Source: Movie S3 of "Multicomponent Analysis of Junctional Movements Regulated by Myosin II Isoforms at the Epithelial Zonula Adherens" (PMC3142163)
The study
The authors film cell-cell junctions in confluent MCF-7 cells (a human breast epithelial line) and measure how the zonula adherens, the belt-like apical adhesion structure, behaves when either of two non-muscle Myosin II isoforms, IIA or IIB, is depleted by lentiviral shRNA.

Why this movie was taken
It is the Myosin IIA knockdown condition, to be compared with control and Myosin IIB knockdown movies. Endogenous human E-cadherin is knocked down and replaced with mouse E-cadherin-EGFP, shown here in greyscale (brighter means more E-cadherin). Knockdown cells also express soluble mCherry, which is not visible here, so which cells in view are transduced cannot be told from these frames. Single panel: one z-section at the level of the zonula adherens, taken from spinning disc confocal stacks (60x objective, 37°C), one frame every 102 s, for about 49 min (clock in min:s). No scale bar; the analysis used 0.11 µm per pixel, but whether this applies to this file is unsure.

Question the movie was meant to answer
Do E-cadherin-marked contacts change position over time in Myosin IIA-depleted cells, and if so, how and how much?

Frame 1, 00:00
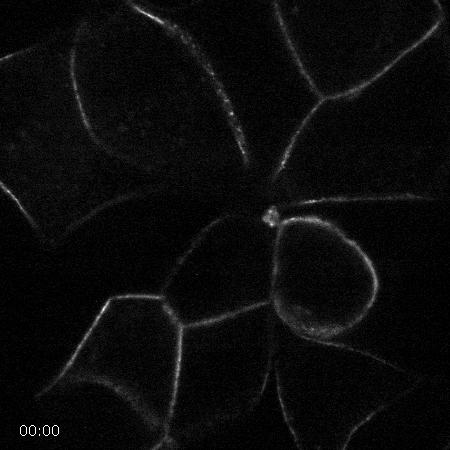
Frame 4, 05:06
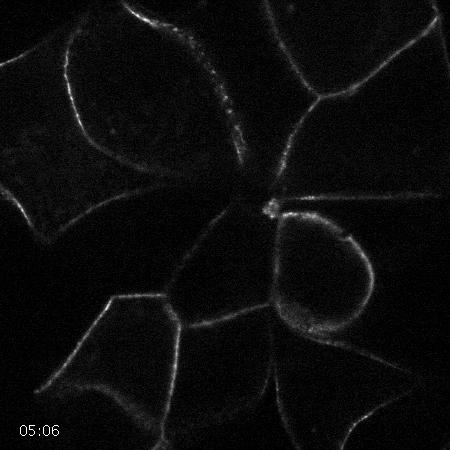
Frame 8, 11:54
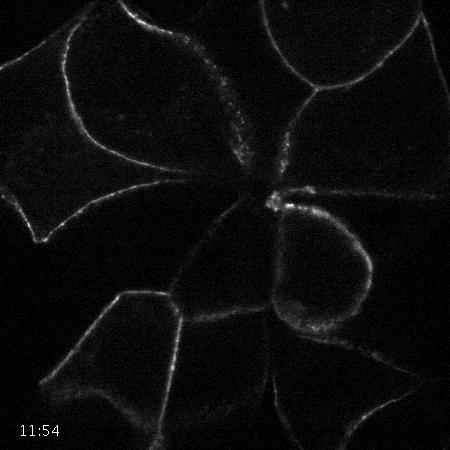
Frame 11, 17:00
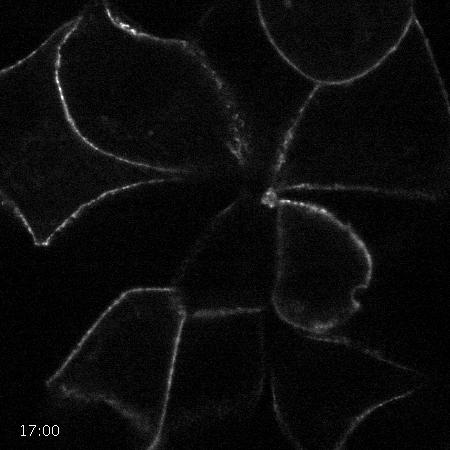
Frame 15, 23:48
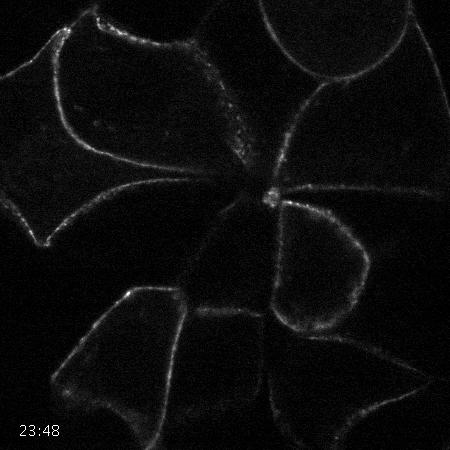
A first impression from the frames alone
The cluster looks like a tiny ring with a dark centre at the hub of a multicellular rosette, and it neither closes nor opens in 49 min. Seen: in close-up the cluster is a small ring of puncta around a dimmer core in many frames (clear in 1, 8, 14, 21-30), with roughly constant size. The left contacts, the punctate contact, the upper contact, the horizontal contact and the round cell all point toward this region. Established: a very small cadherin-bounded profile at a rosette can be the apex of a cell leaving or entering the sheet. Inference: this could be a stalled extrusion, a radially inserting cell or a tiny shared lumen, rather than folded membrane. If constriction normally needs Myosin IIA, a stall would be interesting, but that is speculative.

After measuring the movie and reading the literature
Persistent lumpy cadherin knot, not a clear ring
In one movie, one bright, lumpy patch of the adhesion protein E-cadherin stays at the corner of a rounded cell for 49 minutes at constant size, but a closed dim centre stands out in only 6 of 30 frames, so a ring, tiny lumen or stalled cell exit is not shown.

The deciding tests come first: there is no z-stack of this field, no marker for apex, nucleus or death, and no second Myosin IIA-knockdown movie. What follows concerns one clump in one movie.

A bright E-cadherin clump sits at the upper corner of a rounded cell, beside a place where many contacts point. The first reader saw a tiny ring with a dark centre that neither closes nor opens, and wondered about a stalled extrusion, an inserting cell or a small lumen.

The clump is real. It is seen in 30 of 30 frames, its diameter stays at 16-18 pixels, and its lobes keep their arrangement (correlation 0.64 between the first and last five frames). By the figure's scale bar it is about 3.4 um across. It is displaced 25 pixels while the field drifts far less, and stays beside the round cell's corner. Its fluorescence falls by about 29%; the round cell ends at a similar level but dims later, and other contacts do not dim.

The ring is weaker. A closed central dip beats a solid-disc noise model in 6 of 30 frames, in 4 of the 13 frames cited as clear, and in 3 of 6 five-frame averages. That is more than a smooth disc should give, so a shallow pocket is probably real, but at other times it opens to one side. A clean ring of 5-pixel radius would have a far darker core, although a 3-pixel one would hardly show, and out-of-focus light could fill either. The same test reads 0.42-0.57 on a small enclosed profile in the IIB movie.

The hub is partly extrapolated: most contacts fade out before they reach the clump.

None of three other movies showed the same clump by eye, though related bright vertex foci appear in control and IIB-depleted cells. An automated count failed. One object cannot support a Myosin IIA effect.

Fig 2B of the paper prints this field, with the clump visible at both times and no comment in the text read; asterisks mark nearly all cells around it as transduced. Fig 4, S3 and S4 were not opened. Of papers opened, the nearest besides the source reports membrane extensions after IIB, not IIA, loss.

I favour folded or overlapping membrane at a vertex (about 0.55), an inference no measurement shows directly. Apex, lumen and debris remain possible. Constant size over 49 minutes does not tell a stall from a stable fold. Interest is low.

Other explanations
1) Small apical profile of a cell leaving or entering the sheet, stalled (0.1). For: size, place near the hub, constant area (30 of 30 frames). Against: enclosed dip in only 6 of 30 frames; no contraction. Untested: nucleus or body below (no z-stack). Constant size for 49 min cannot tell a stall from a stable structure.
2) Small shared lumen or apical pocket (0.1). For: the dip recurs in 3 of 6 windows. Against: depth at most 0.18, and open on the right at other times. Untested: apical marker.
3) Debris, or a remnant of a division or dead cell stuck at the vertex (0.15). For: discrete, stable clump beside a round cell. Against: stays at the corner over 25 px net displacement. Not excluded; untested with any death or midbody marker.
4) Imaging artefact of the whole clump (0.04). Against: persistent lobes, no saturation, motion unlike drift. Focus change may still explain part of the dimming.
5) Something else (about 0.06).

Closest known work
Nearest opened paper: PMC3142163 (source). Same field, cluster visible in Fig 2B without comment. Left as new: only the measured persistence and shallow pocket of this one clump.
PMC6756789 (passages opened): IIA or IIB knockdown in MDCK. IIB knockdown gives twisted junctions with large junctional membrane extensions; IIA knockdown lowers junctional alpha-catenin and gives fewer cadherin clusters on E-cadherin-coated substrates. Same: overlapping junctional membrane after loss of a myosin isoform. Differs: other isoform, other line, no vertex ring. Its IIA result does not predict a larger cadherin clump, which speaks against a IIA cause.
PMC9209458 (passages opened): Pak3 loss in fly epithelium gives junctional actin protrusions over 1.5 by 3 um. Same: micron-scale clump at junctions. Differs: actin, Pak3, fly.
Search abstracts only, not opened: PMC6224566 (vSrc extrusion with a constricting pseudo-cytokinetic ring), PMC10247533 (rosettes with a central lumen in mouse node), PMC1920554 (IIA at apical junctions).

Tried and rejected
First tracker slid onto the round cell's arc; replaced by a centroid tracker. A per-angle core/rim test put its core at the clump's outer edge; its ratios were discarded for the enclosed-basin test. Automated blob counting failed with a code error and was not rerun, so cross-movie comparison is by eye. The dip test on the IIB knot window took in cell interiors and gave one absurd value (2.11), so it is unusable; in the triangular profile the dip fell from 0.57 (frame 4) to 0.05 (frame 8) but read 0.12-0.22 in frames 9-12 with its minimum near the window edge, so only frames 1-4 serve as positive control. The absolute scale was not settled by matching the control movies; figure bars were used. The null is a smooth disc, not a lumpy clump, so dips above it do not prove a ring. An earlier statement that the clump dims in step with the round cell is narrowed: it ends at a similar level but dims sooner, and the round-cell box may include neighbouring contacts.

